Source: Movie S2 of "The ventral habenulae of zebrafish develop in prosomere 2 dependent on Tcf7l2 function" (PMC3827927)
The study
The authors ask where in the embryonic zebrafish diencephalon the neurons of the ventral habenulae come from, using long-term two-photon time-lapse imaging, laser ablation, photoconversion cell tracking and mutants.

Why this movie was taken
It is a high-magnification view of one GFP-expressing cell group, the thalamic-epithalamic early projecting cluster (ThEPC, arrowhead label), in the left brain hemisphere of a living Et(-1.0otpa:mmGFP)hd1 transgenic embryo; no treatment or mutation is mentioned. Single panel, dorsal view, anterior to the left. Each frame is a maximum projection of a 200 µm deep stack (1 µm steps). The only marker is GFP; colours show depth in the stack (colour bar at left), not cell type, and which end is shallow is not stated. Coloured dots and lines are manual tracks of individual cells. One stack every 10 min, from 32 to 52 hours post fertilization; the printed clock runs from 00:00:00 to 20:00:00 (h). Gamma 0.60. Scale bar 20 µm.

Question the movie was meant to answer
What kinds of cells make up this cluster, and how do they behave over time?

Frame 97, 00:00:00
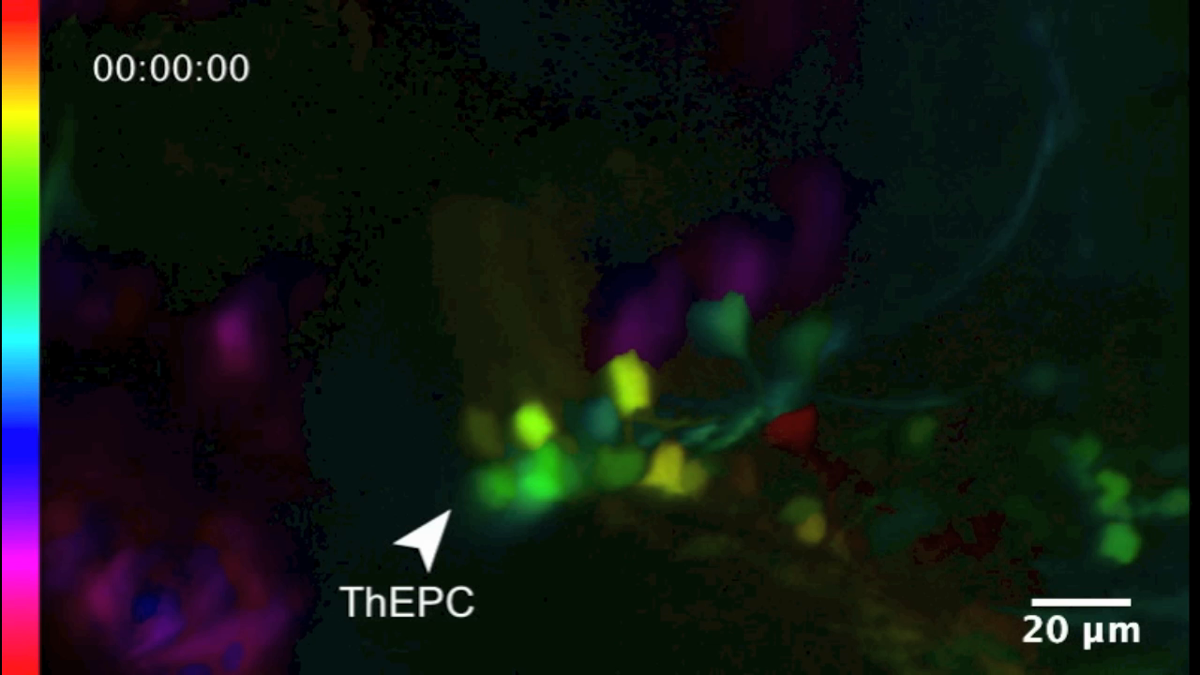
The ThEPC is a small group of GFP-expressing cells in the left diencephalon, near the boundary between thalamus and dorsal epithalamus, where the habenulae form. In the zebrafish brain generally, neurons arise from progenitors lining the ventricle, leave the cell cycle, move away and extend axons. Dorsal habenular neurons send theirs through the fasciculus retroflexus to the interpeduncular nucleus, while ventral habenular neurons connect to the raphe. Where the ventral neurons are born is the study's question, and the cluster could contain settled neurons, migrating precursors or both.

At 32 hpf, at least part of the cluster is already differentiated. About ten labelled somata, mostly 8–12 µm across, lie close together at several depths. Several are pear-shaped, and at least two taper into a single neurite that heads toward a shared bundle running posteriorly, so early axon outgrowth probably began before filming. Two fine processes already continue past the bundle: one runs straight back, and another appears to leave beside a pear-shaped soma and arcs posteriorly, then toward the midline. Axons have therefore probably pioneered two routes, though their parent cells and targets cannot be resolved here. Other somata are rounded with no visible process; they may be younger neurons, migrating precursors, or cells whose thin neurites are too dim to see. GFP reports transgene activity, not cell identity, so tracking must separate stationary, projecting cells from any that move or divide.

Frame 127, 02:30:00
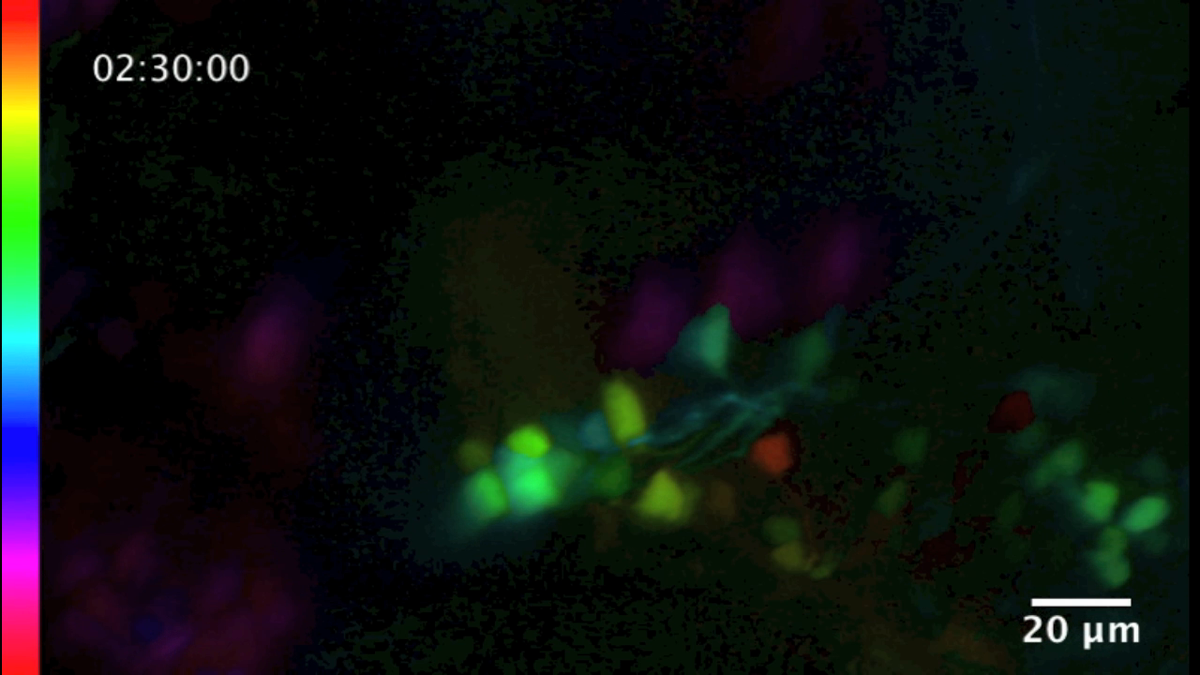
Over these two and a half hours the ThEPC behaves as a settled group of neurons whose axons are still growing. Its somata keep their neighbours, and most of their shifts of a few micrometres are in a similar direction, which fits tissue growth or embryo drift better than individual migration. No cell clearly divides or leaves.

Axon ends advance along both early routes. Just lateral to the straight process, a brighter end moves posteriorly from the bundle at 00:20 to the posterior GFP-positive cells by about 01:40, some 28 µm at near 20 µm/h. On the medial arc, a short bright end leaves the side of a pear-shaped soma around 00:50 and travels about 37 µm between 01:00 and 02:10, roughly 30 µm/h. Moving ends that leave thin, dim shafts behind fit growth cones following earlier axons; rising GFP in a fixed axon would not move an end. The original straight process and much of the arc fade, but so does the faint signal around them, so weaker signal is likelier than retraction. Strands in the bundle also become easier to resolve from about 01:10.

Farther posteriorly, a separate group of GFP-positive cells spreads and rearranges, and another labelled cell appears nearby. These cells seem less fixed than the ThEPC, but their identity and origin remain unknown.

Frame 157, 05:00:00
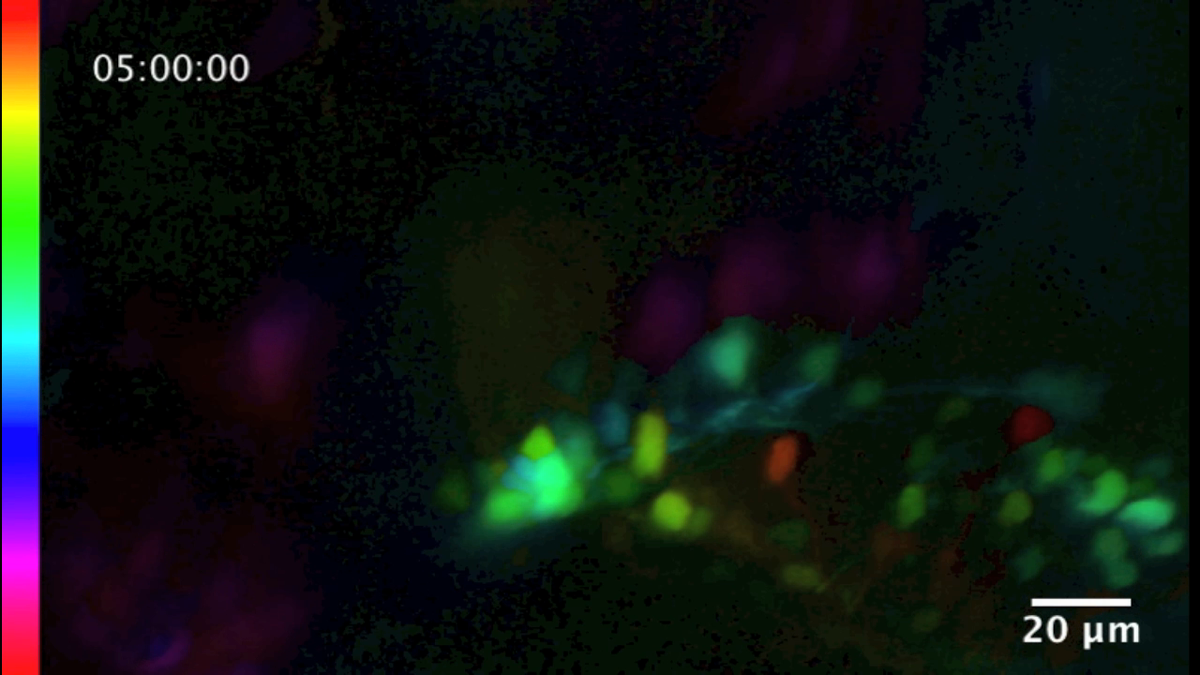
ThEPC neurons are still extending axons along both routes. A thin process emerges beyond the bundle by about 03:10, and its end, swollen at 03:30, moves steadily back to reach the posterior GFP-positive cells by about 04:40, roughly 25 µm in an hour and a half. That pace, near 20 µm/h, and the moving swollen end suit growth cone advance. It follows the course of the straight process seen at the start, so it is probably a follower on an existing axon and not a pioneer. Whether it is one axon or several, and whether it contacts those cells or passes at another depth, is unresolved. On the medial arc, the earlier end slows to about 9 µm/h as it continues medially, perhaps because its surroundings change, and another faint segment appears behind it by 04:40–05:00, probably a further follower.

The somata stay in place as this happens, strengthening the view of settled, projecting neurons. Some change outline: one pear-shaped cell rounds up, and an elongated one shows a short tail that is gone by 05:00, perhaps through process remodelling or rotation.

Faint cells appear beside the cluster from about 03:40, and more become visible posteriorly. They may be newly expressing GFP or arriving by migration; no clear division or path distinguishes these.

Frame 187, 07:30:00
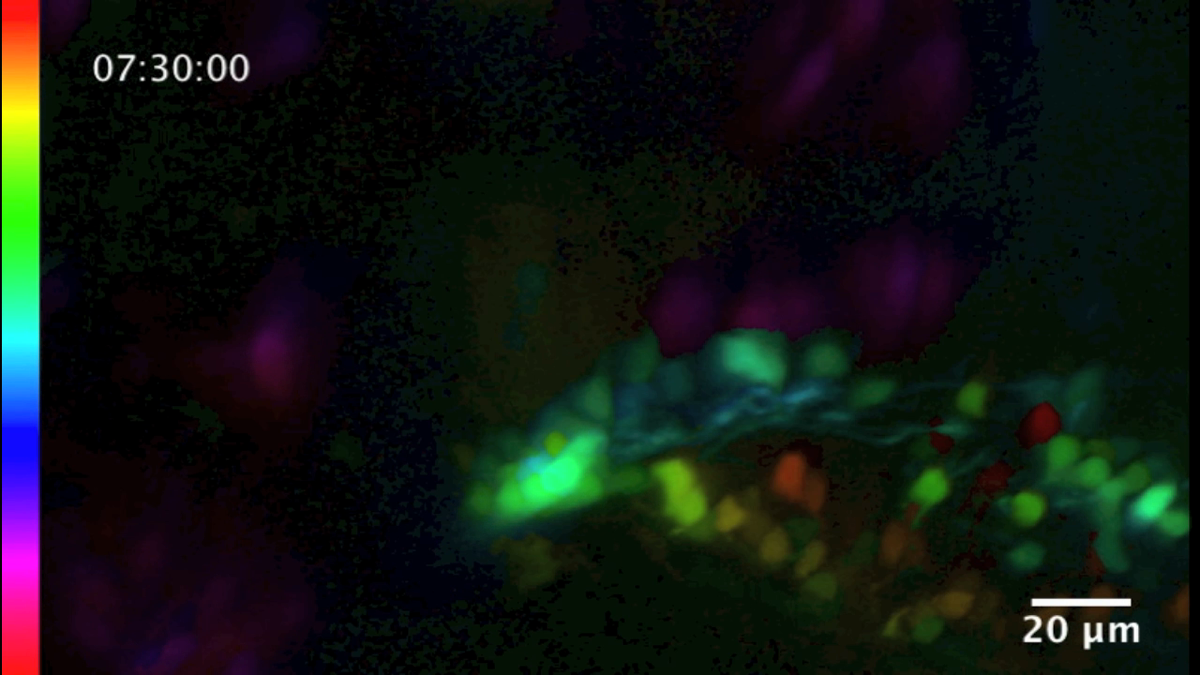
The ThEPC's axon tract is building up while cells beside it begin to move. A second set of axons diverges from about 06:10 and reaches toward the posterior GFP-positive cells by 07:30. Its swollen end advances about 24 µm between 06:20 and 07:30, close to 20 µm/h, so this is growth cone advance and not only rising GFP. By about 05:20–05:40 the earlier thin process continues past those cells, so they are probably not its endpoint.

Medially, a very faint GFP-positive cell appears by about 05:50 and travels some 12 µm laterally and posteriorly by 07:00. By 07:20–07:30 a labelled lobe lies on its cluster-facing side, joined by a thin link, as expected of a leading process. This is probably a young cell migrating toward the ThEPC.

Along the tract's medial side, several faint somata become a continuous row with little displacement, which suits newly expressing neurons better than arrivals. The elongated lateral cell forks at its end facing a rounded neighbour at 05:20–05:40, then closes the gap and abuts that neighbour by about 06:30–06:50. This favours process remodelling over rotation as the cause of its earlier tail and suggests slow migration. Beyond this pair, a chain of cells becomes visible, perhaps a migratory stream, but their origin is unresolved. No clear division is visible.

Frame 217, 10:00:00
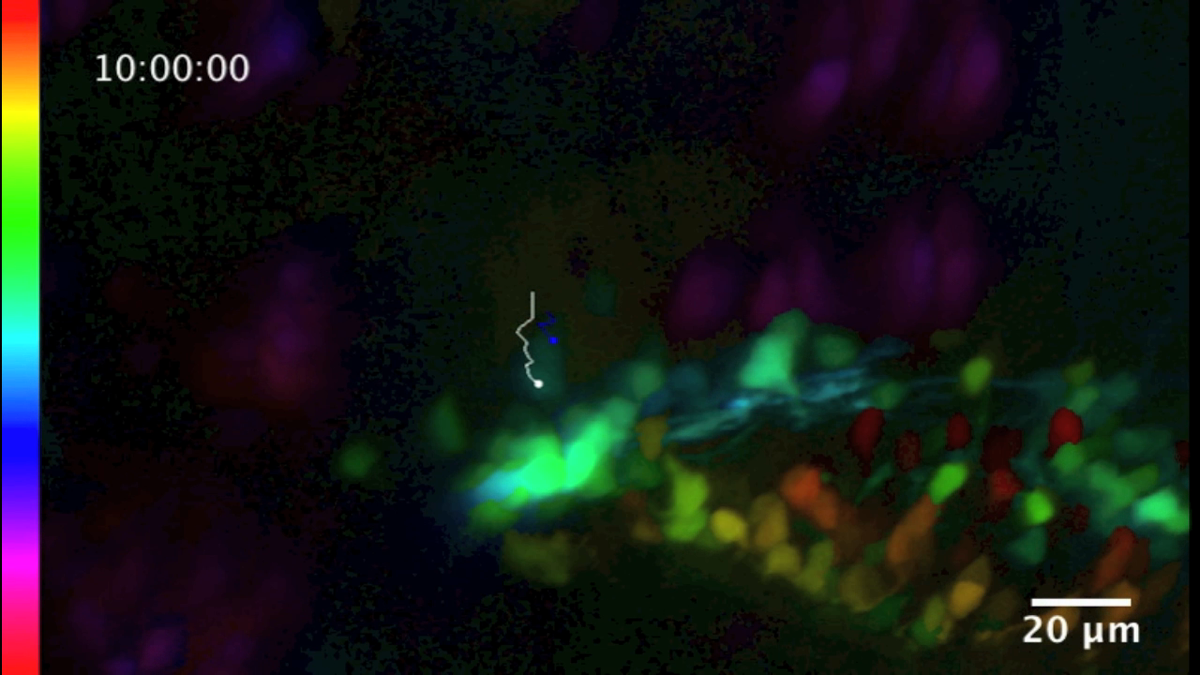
Two cells now migrate toward the ThEPC, the first good evidence here for recruitment. From 07:50 the tracked medial cell's marked point moves about 19 µm in 2 h 10 min, roughly 9 µm/h, and nearly reaches the cluster. Part of this is the cell body shifting from the rear to the front of an elongated profile, as in migration behind a leading process. Anteromedially, an untracked cell appears by 08:10 and moves about 11 µm laterally and posteriorly between 08:30 and 10:00, its trailing end tapered. Neighbouring somata drift little, so tissue movement explains neither path. Neural precursors or young neurons leaving the ventricular region would fit, but their birthplaces are not visible.

A second track begins at 09:10 within the rear end of the tracked cell's profile. This could be a sister after an unseen division or a follower overlapping it; no cleavage is visible. Another faint cell lies farther back from about 08:10–08:20. A second anterior cell brightens with little directed movement, more like new expression.

A large soma beside the tract meanwhile changes from rounded to pear-shaped, tapering toward the axons by 09:00–09:20, as expected of a neuron extending or reshaping its neurite. The tract persists. The lateral pair remains together with fine protrusions, while more cells become visible posteriorly.

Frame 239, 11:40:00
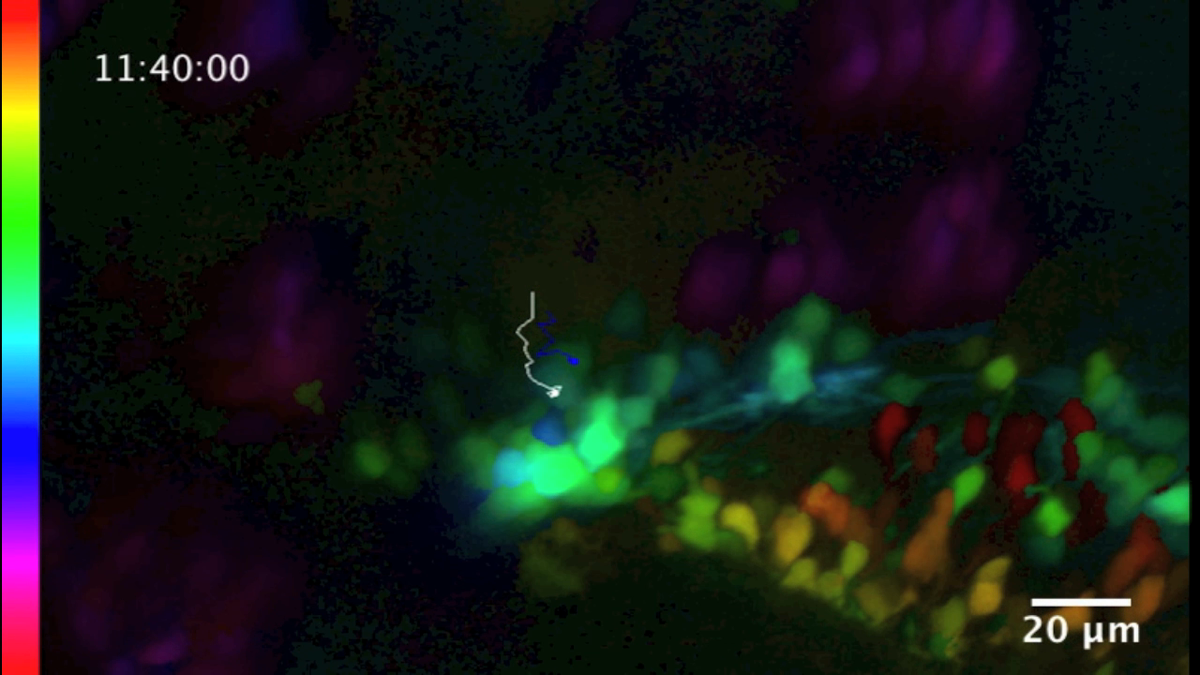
The ThEPC gains a probable recruit while the first tracked migrant slows. The anteromedial cell covers another 8 µm and abuts the cluster's anterior edge by about 10:40, ending a run of some 19 µm since 08:30; it then stays against the ThEPC somata and becomes hard to separate from them. The first medial cell's tracked position moves only about 4 µm, mostly before 10:40, then stays nearly still. Neighbouring somata drift posteriorly by a similar amount, so it has probably slowed on meeting the cluster, although integration or axon formation is not visible. The second tracked cell moves about 6 µm, partly laterally and mostly by 10:50. From about 10:40 it is distinct as a separate body at another depth from the first, which shows two cells but does not decide between sister and follower.

Between these cells and the cluster, a rounded soma at yet another depth becomes clear by 10:40. It could be newly expressing GFP, another arrival or a cell uncovered by shifting neighbours. The ThEPC somata also become more separate, with no clear division, suggesting rearrangement.

The axon tract persists. The large soma beside it resolves into two adjacent cells by 11:10–11:40, so its earlier pear shape may partly have been overlap rather than neurite remodelling.

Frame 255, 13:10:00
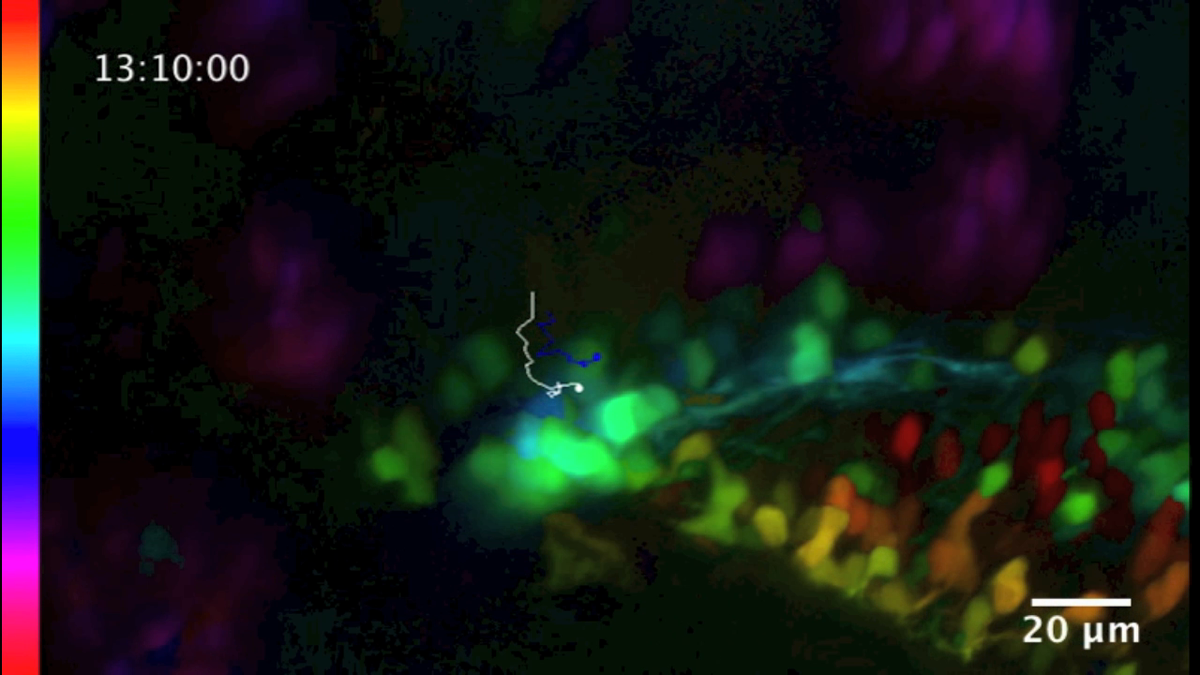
The ThEPC is mainly adding axons to its tract. A well-labelled strand that faded out just past the soma beside the tract now runs roughly 20 µm farther posteriorly, after allowing for tissue drift, lengthening from about 12:00. Its end is swollen at 12:20–12:30 and the front keeps moving back through 12:50 and 13:10, at about the pace of the earlier axons. This fits a growth cone better than rising GFP or axons shifting into alignment. Fainter fibres already lay along this course, so later axons are probably following pioneers, as in other early brain tracts.

Both tracked medial cells move about 5 µm posteriorly, mostly in the last 20 min, but nearby ThEPC somata shift by a similar amount. The cells therefore show little independent posterior migration. Those somata also shift medially while the tracked cells do not, so the gap narrows by a few micrometres. This supports settling beside the cluster, though neither cell shows a visible axon.

More somata become distinct anterior to the cluster, with no clear route or division; increasing GFP expression is as plausible as arrival. Posteriorly, cells largely keep their neighbours, and one deep cell narrows into a neck, perhaps forming or reshaping a process.

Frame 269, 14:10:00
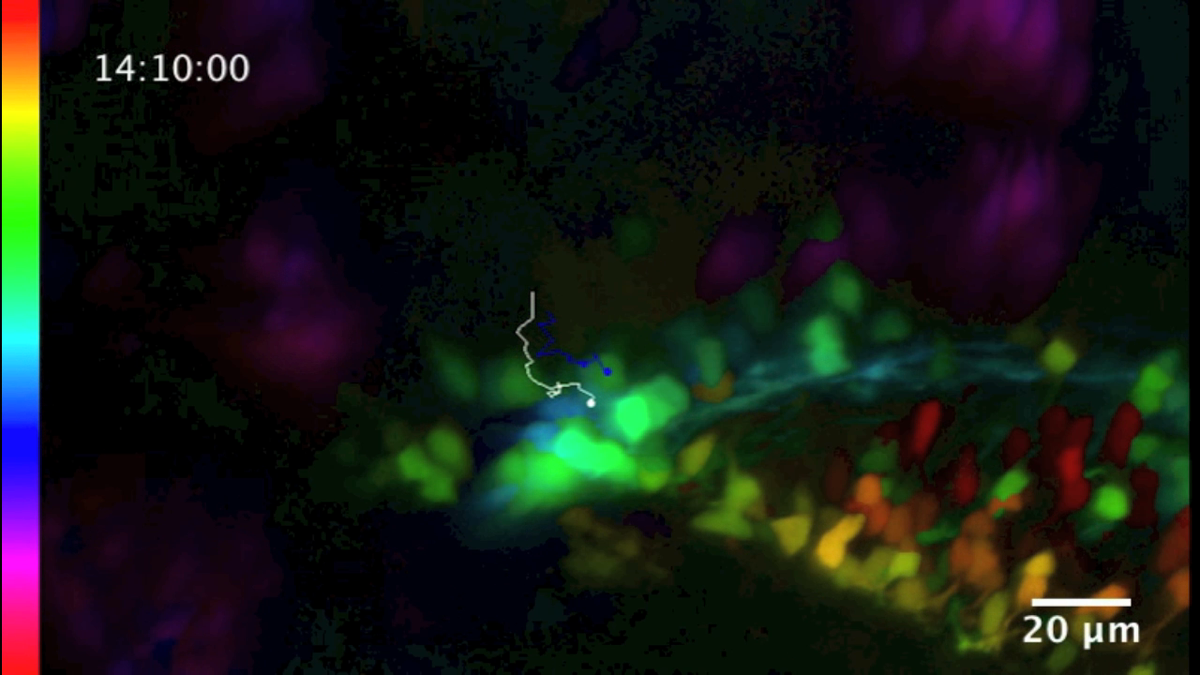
The medial cells are moving in on the ThEPC again. The first tracked cell shifts about 3 µm laterally, fairly steadily, and the second by a similar amount, mostly after 13:40. The adjacent ThEPC somata drift posteriorly by 2–3 µm but barely laterally, so tissue drift explains only the posterior part of these paths. This suggests slow active migration or local packing into the cluster, and makes the first cell's earlier stop look more like a pause than final settling. A faint anteromedial cell appears to shift the same way, perhaps as part of a wider inflow, but its identity between frames is less certain. Neither tracked cell shows a visible axon.

The axon tract keeps growing. The strand that was lengthening by 13:10 extends on past a posterior soma by about 13:40–13:50. Beside it, a second strand diverges slightly medially and its free end advances roughly 10 µm between 13:10 and 13:40, when it is swollen like a growth cone. Both strands then lose contrast, as earlier shafts did once their bright ends had passed, so the dimming does not count against growth.

The necked posterior cell separates into a rounded body and a small distal piece by 14:00; process thinning, overlap or division remain possible.

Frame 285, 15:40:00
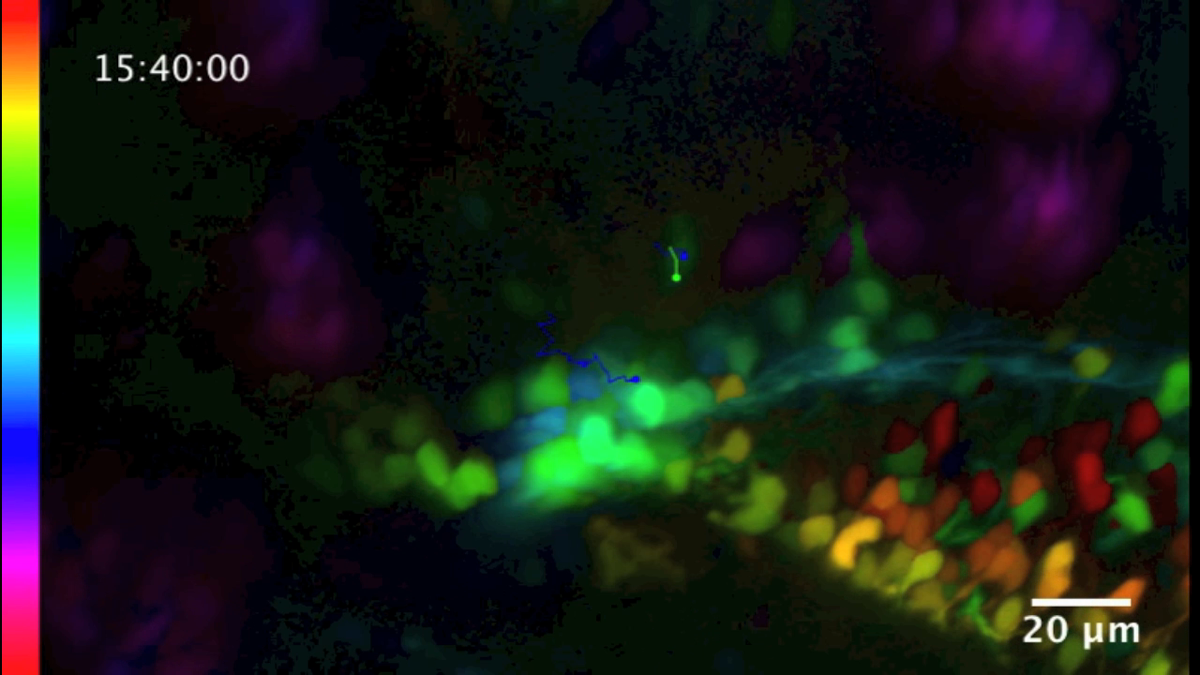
A precursor on the medial side of the ThEPC has probably just divided, good evidence here that some GFP-positive cells still proliferate. The faint cell, tracked from 14:40, moves slowly posteriorly as a single oval body; its track has split by 15:40, the two ends about 4–5 µm apart along a weakly labelled, elongated profile. Cleavage is not resolved and overlapping cells could mislead, but a split track fits two daughters. If so, the transgene switches on before the final division in at least some cells, and the medial supply may include dividing precursors.

The second tracked cell now abuts a ThEPC soma. Its separation from that soma falls from roughly 10 to 5 µm, beyond shared posterior drift, supporting active movement into the cluster. The first migrant's track ends after 14:30, so its fate is unknown.

Beside the tract, a tapered profile reaches medially from the row of somata by 15:20–15:40: either a new process or another cell moving in. The axon tract persists.

